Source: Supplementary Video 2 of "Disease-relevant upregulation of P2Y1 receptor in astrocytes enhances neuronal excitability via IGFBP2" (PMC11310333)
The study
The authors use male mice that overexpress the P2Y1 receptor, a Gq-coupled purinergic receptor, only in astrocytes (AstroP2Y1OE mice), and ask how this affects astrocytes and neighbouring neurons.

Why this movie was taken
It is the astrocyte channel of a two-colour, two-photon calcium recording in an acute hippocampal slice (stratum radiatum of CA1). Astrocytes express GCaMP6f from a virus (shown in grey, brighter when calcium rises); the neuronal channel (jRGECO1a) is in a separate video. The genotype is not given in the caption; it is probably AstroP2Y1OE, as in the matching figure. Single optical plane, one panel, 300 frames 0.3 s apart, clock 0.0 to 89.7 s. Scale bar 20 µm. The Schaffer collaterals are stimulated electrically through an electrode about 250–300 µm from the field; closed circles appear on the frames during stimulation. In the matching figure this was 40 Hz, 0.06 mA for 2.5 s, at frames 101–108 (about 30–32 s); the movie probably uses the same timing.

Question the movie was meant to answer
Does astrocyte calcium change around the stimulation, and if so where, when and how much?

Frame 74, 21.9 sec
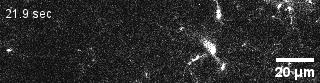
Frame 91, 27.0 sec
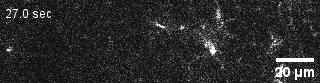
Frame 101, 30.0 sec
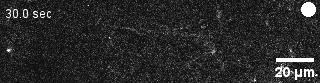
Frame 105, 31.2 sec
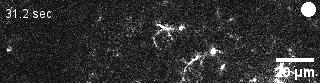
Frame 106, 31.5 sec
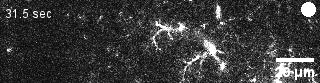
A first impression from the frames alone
Successive bouts recruit different branches from the same node, including one the stimulus did not visibly recruit. Seen: at 22.8-27.0 s mainly the node and leftward stem light; at 31.2 s the stem and its descending fine branches light; at 84.3 s a faint broad process runs from the node toward the upper edge, with no clear counterpart in the evoked frames; at 87.0 s the descending branches and a short hook toward the soma light while the stem between is weak. Inference: the node may act as a branch point that gates which branch receives calcium or IP3, so the evoked response is not simply a larger version of spontaneous activity. A second cell's process overlapping the node is an alternative.

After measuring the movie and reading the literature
Astrocyte calcium bouts light different branch combinations
In one astrocyte arbor, spontaneous calcium bouts lit different sets of branches; 18 of 24 branch events followed activity at the bright spot between them, but a separate bright structure predicted them equally well, so a gate is not shown.

A gate cannot be tested on this file: that would need a perturbed node, a dye fill or a volume. What can be counted is which branches light, and whether the node was active first.

The arbor left of the central soma contains a compact bright node, a leftward stem and tip, fine descending branches, and a faint process running up to the image edge. The variation between bouts is real. Of 8 spontaneous node peaks, the descending branch is strong in 2 (frames 58, 291), stem and tip take part in 5, and at 2 (66, 275) none of these left branches lights. The 87.0 s picture of node, hook and descending branch with a dim stem had already appeared at frames 57-58. The reader's stills miss frames 284-285, when stem, tip and descending branches are all bright. Drift and repeated frames do not explain it.

The node is not required: 6 of 24 branch events began with it quiet. The other 18 began with it active or just active, more than shifted traces would give (2.7%), and in the late bout the left branches follow it by 2-4 frames. That counts towards a relay. However, a separate bright structure at the upper edge predicts the same 24 events with identical counts, and the early bouts show no consistent lag. The association may only reflect shared active periods. A strict gate is contradicted; a soft one is undecided.

The upward process stands out strongly at 1 of 8 node peaks, weakly at 1 before stimulation, and marginally at 2. Its late rise leads the node's main rise, but follows an earlier node pulse, so direction is open. In the evoked response its region gains 28 grey levels, against 23 in the late bout, while both flanks gain 29. One template scored it as partly recruited; a stricter one could not decide against neuropil texture. Sparing by the stimulus is therefore not shown, and neither is a spontaneous pattern distinct from the evoked one.

The simplest reading is spontaneous events at several sites with variable spread, and a stimulus response nearly everywhere within a few frames. Mechanism is untested. The source paper says evoked signals cover whole territories and start in processes, but its Figs 1, 2 and Supplementary Fig. 3 plot rectangular-ROI averages. Independent nodes with occasional spread are published, as are variable domains and conditional spread. The other two movies are the same recording. This is one arbor showing known behaviour.

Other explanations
1. The upward signal is another, slightly out-of-focus astrocyte process overlapping the node. For: broad and diffuse, with its own bright spot at the upper edge; correlation with tip 0.07 and descending branch -0.08. Against: it ends at the node, correlates 0.51 with it, and leads its large late rise (half-rise 277.7 against 279.5; late cross-correlation best with the process 2-3 frames ahead, 0.74). Against that order: the node had already pulsed at 274-276, before the process rose. About 40% as origin of the process; compatible with the main explanation.
2. The node is a soft gate or relay, favouring spread without being required. For: 18 of 24 onsets, above chance; node leads the left branches in the late bout. Against: 6 of 24 onsets with the node quiet, equal counts from a separate structure, no consistent lag early. About 20% (raised from my first estimate). A strict gate that every branch event needs is contradicted by the 6 of 24.
3. The stimulus spared the upward process. For: mean contrast over flanks at 106-125 is -0.06 SD; an injected late-sized rise lifted the template score from 0.51 to 1.24. Against: same absolute rise as in the late bout; the uninjected score was 0.51, not zero, on rows 0-20, outside its shifted null (maximum 0.20-0.23); on rows 3-17 it was 0.06-0.09 in a null of SD 0.45-0.47, so undecided; the top rows 1-5 exceed both flanks when evoked (35 against 16 and 27). About 10%.
4. Artefact (drift, repeated frames, neuronal bleed-through). Against: checks. Below 3%.

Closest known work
Nearest: PMC7170846 (opened, passages): hippocampal astrocyte nodes are bright spots at branch points with individual activity; most events stay in one node, some spread depending on shaft width, and multi-node events mostly begin at a node. Same: node alone, or with variable neighbours. Differs: STED/confocal spongiform nodes, many finer than this spot, mainly organotypic slices, no P2Y1 overexpression or axon stimulation. Left as new: only that one arbor in this preparation shows such variation across 8 node peaks.
PMC4632942 (opened, passages): variable spontaneous domains in single astrocytes compared with visually activated ones; maps significantly similar in 15 of 37 cells. Differs: in vivo cortex, maps rather than named branches.
PMC11089000 (opened, passages): conditional spread from distal processes to soma, with local activity that does not propagate. Differs: in vivo, delay maps.
PMC5908897 (opened, passages): 3D imaging guide; responding volumes can lie outside one plane, and repeated stimuli are needed to separate evoked from endogenous events. That is the limit here.
PMC5660282 (abstract only): heterogeneity of ATP-evoked transients.

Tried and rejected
My first draft said the tip and twig at frames 69-71 lit with the node dark or weak. The node was at 30.9 SD within the three frames before, so that case is withdrawn. It also read the late bout as arriving at the node from above; the node's earlier pulse at 274-276 makes that order unsafe. The rows 0-20 template suggested partial evoked recruitment of the upward process (0.51); rows 3-17 gave 0.06-0.09 in a wide null, so neither recruitment nor sparing is claimed. A neuronal driver of the late bout: no localized rise in Video 1, where the same display showed evoked dendrites. Drift and duplicates ruled out.

